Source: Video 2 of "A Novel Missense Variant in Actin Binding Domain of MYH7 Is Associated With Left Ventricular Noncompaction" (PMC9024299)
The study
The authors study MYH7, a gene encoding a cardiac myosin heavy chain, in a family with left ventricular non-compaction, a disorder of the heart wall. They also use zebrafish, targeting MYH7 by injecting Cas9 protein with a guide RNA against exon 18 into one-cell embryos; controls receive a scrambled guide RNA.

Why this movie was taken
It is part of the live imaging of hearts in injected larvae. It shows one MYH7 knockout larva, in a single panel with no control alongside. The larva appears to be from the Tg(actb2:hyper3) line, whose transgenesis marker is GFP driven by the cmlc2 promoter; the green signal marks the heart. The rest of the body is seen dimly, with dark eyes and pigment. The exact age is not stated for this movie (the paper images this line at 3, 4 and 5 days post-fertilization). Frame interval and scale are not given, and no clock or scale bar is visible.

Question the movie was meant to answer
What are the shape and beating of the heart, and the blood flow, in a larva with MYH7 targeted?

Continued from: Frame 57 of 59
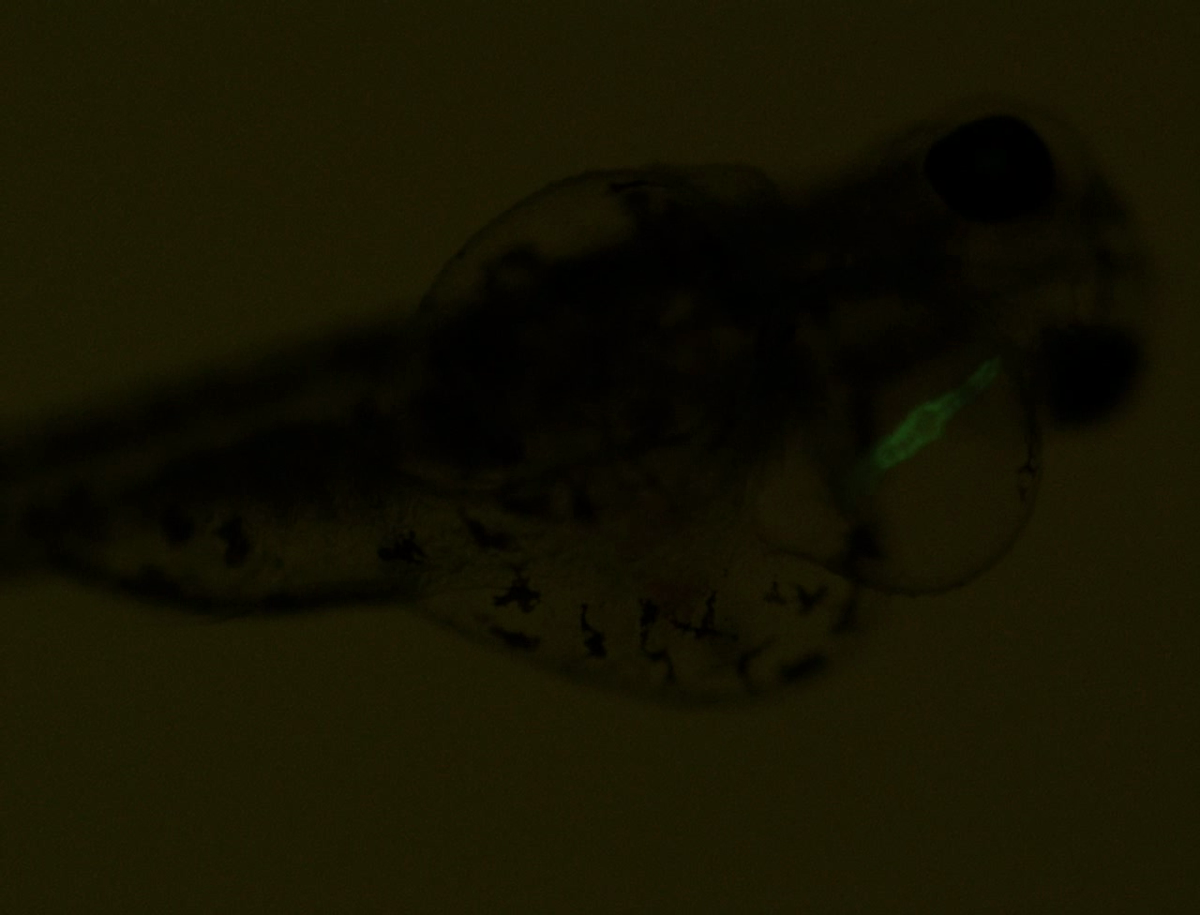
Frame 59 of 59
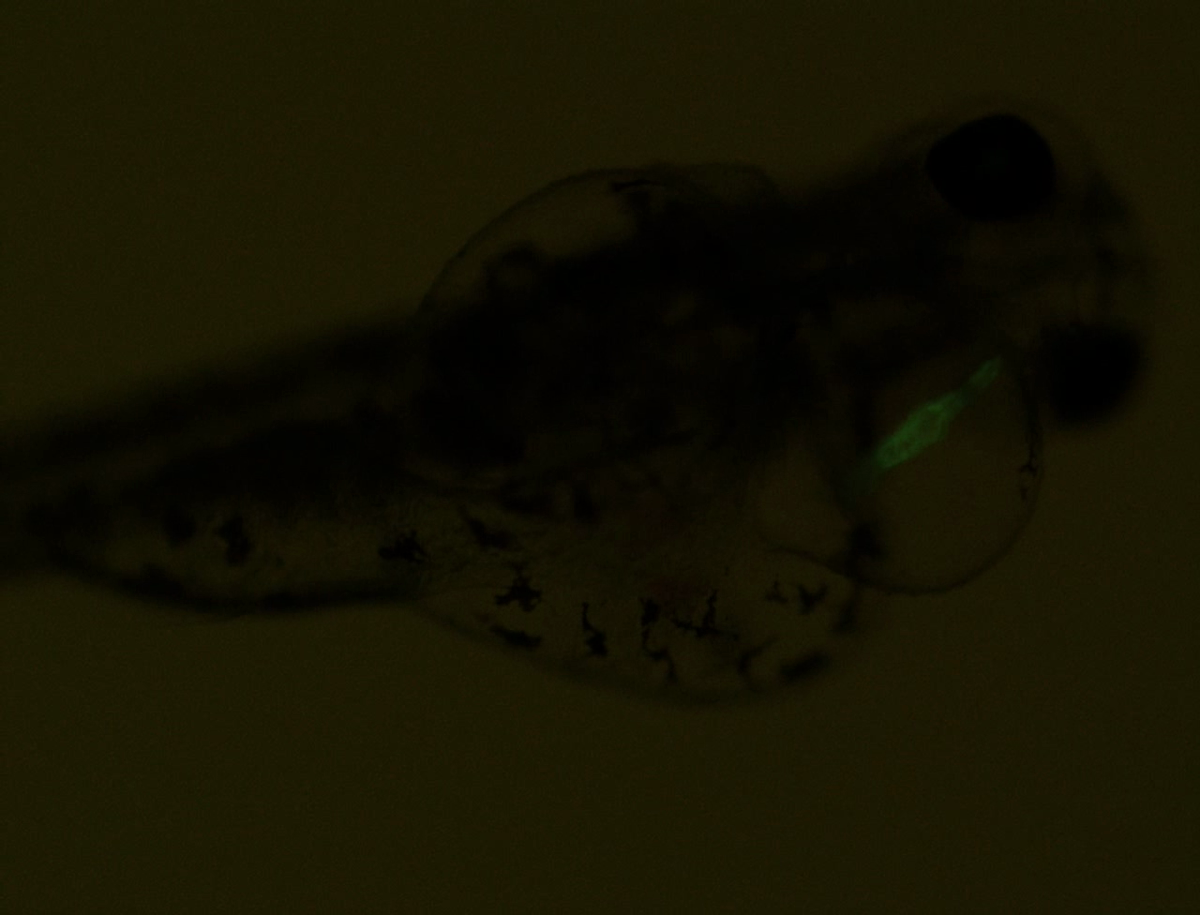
The heart makes only a small part of a stroke in these last two frames. The inflow-side segment widens slightly and the tube shifts a little toward the body wall, much less than in a full swing. Two frames near mid-stroke would look like this in a heart that is still beating, so this is not evidence that it has stopped. The arm toward the head remains thin, and the pericardial sac keeps its distended outline.

Two faint, tinted patches on the yolk stay in place beside the pigment cells. They might be blood cells pooled where venous return has stalled, which would fit a heart that cannot clear its inflow, but individual cells are not resolved and the patches could be yolk or optical tint. The movie thus ends as it began, with an unlooped, narrow heart. Its wall moves in a regular but feeble rhythm, and no circulation is demonstrated.

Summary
The larval heart should be a looped, two-chambered pump in which cardiomyocyte myosin pulls on actin, so that atrium and ventricle empty in turn. In this MYH7-targeted larva, cmlc2-driven GFP shows heart muscle has formed, but as a thin, nearly straight tube crossing a hugely distended pericardial sac from frame 1 to frame 59. The bright stretch, with a probably hollow swelling, runs into a dim, thin-walled sleeve toward the yolk. The heart beats regularly. The whole bright tube swings between the body wall and the sac cavity by about 14% of the swelling's width, while the surrounding tissue stays still. The yolk-side end of the bright stretch narrows by about 15 to 20% in its clearest strokes (frames 4 to 5, 13 to 14, 18 to 19, 34 to 35 and 48 to 49) and then reopens. The swelling and the stretch just beyond it tend to widen as that end narrows, by smaller amounts. The arm toward the head moves but barely changes calibre. Too few working motors would explain the feeble strokes, and poor output would explain the edema.

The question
The movie answers partly. Heart shape is clear: the heart is narrow, unlooped and stretched across a swollen sac (frames 1, 17, 33, 49 and 59). Beating is present and rhythmic: as sampled, one cycle takes about 2.3 frames, or roughly 25 cycles over the movie. A faster rhythm could look the same, and no frame interval is given, so the true rate is unknown. The strokes seem to fade every seven or eight frames only because the frames slip through the cycle. Ejection is not shown. Blood flow is not answered: nothing is seen moving in the body apart from the heart, but the body is too dim to rule it out. With one larva, no control alongside and no genotype shown, the movie fits loss of MYH7 function but cannot by itself assign the defect to MYH7.

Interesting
First, the inflow end and the region around the swelling change calibre in nearly opposite phase. This may be two parts of the tube contracting in turn, or fluid sloshing between them. I am confident of the rhythm, but only moderately of its meaning, because a tube rolling as it swings could look alike. Zebrafish have several cardiac myosins (PMC8783688), and mosaic editing may also spare cells, so either could sustain the beat. High-speed imaging with atrial and ventricular markers, calcium imaging and sequencing of the edited hearts would test this.

Second, a clear bulge beside the trunk accompanies the pericardial swelling. Edema is wide, and stretching by the sac might worsen the straight heart. In other work, vmhc and vmhcl mutants have an enlarged ventricle (PMC8783688), unlike this narrow tube, so something more than weak ventricular myosin may shape it. I am fairly sure of the swelling, but not of its cause or effect. Time-lapse from before looping would show which comes first, and draining the sac would test whether shape recovers.

Third, two faint tinted patches on the yolk stay in place and keep nearly the same strength throughout. They could be pooled blood from stalled venous return. Confidence is low, since they may be optical or part of the yolk. A red-cell reporter or brighter transmitted light would settle it.

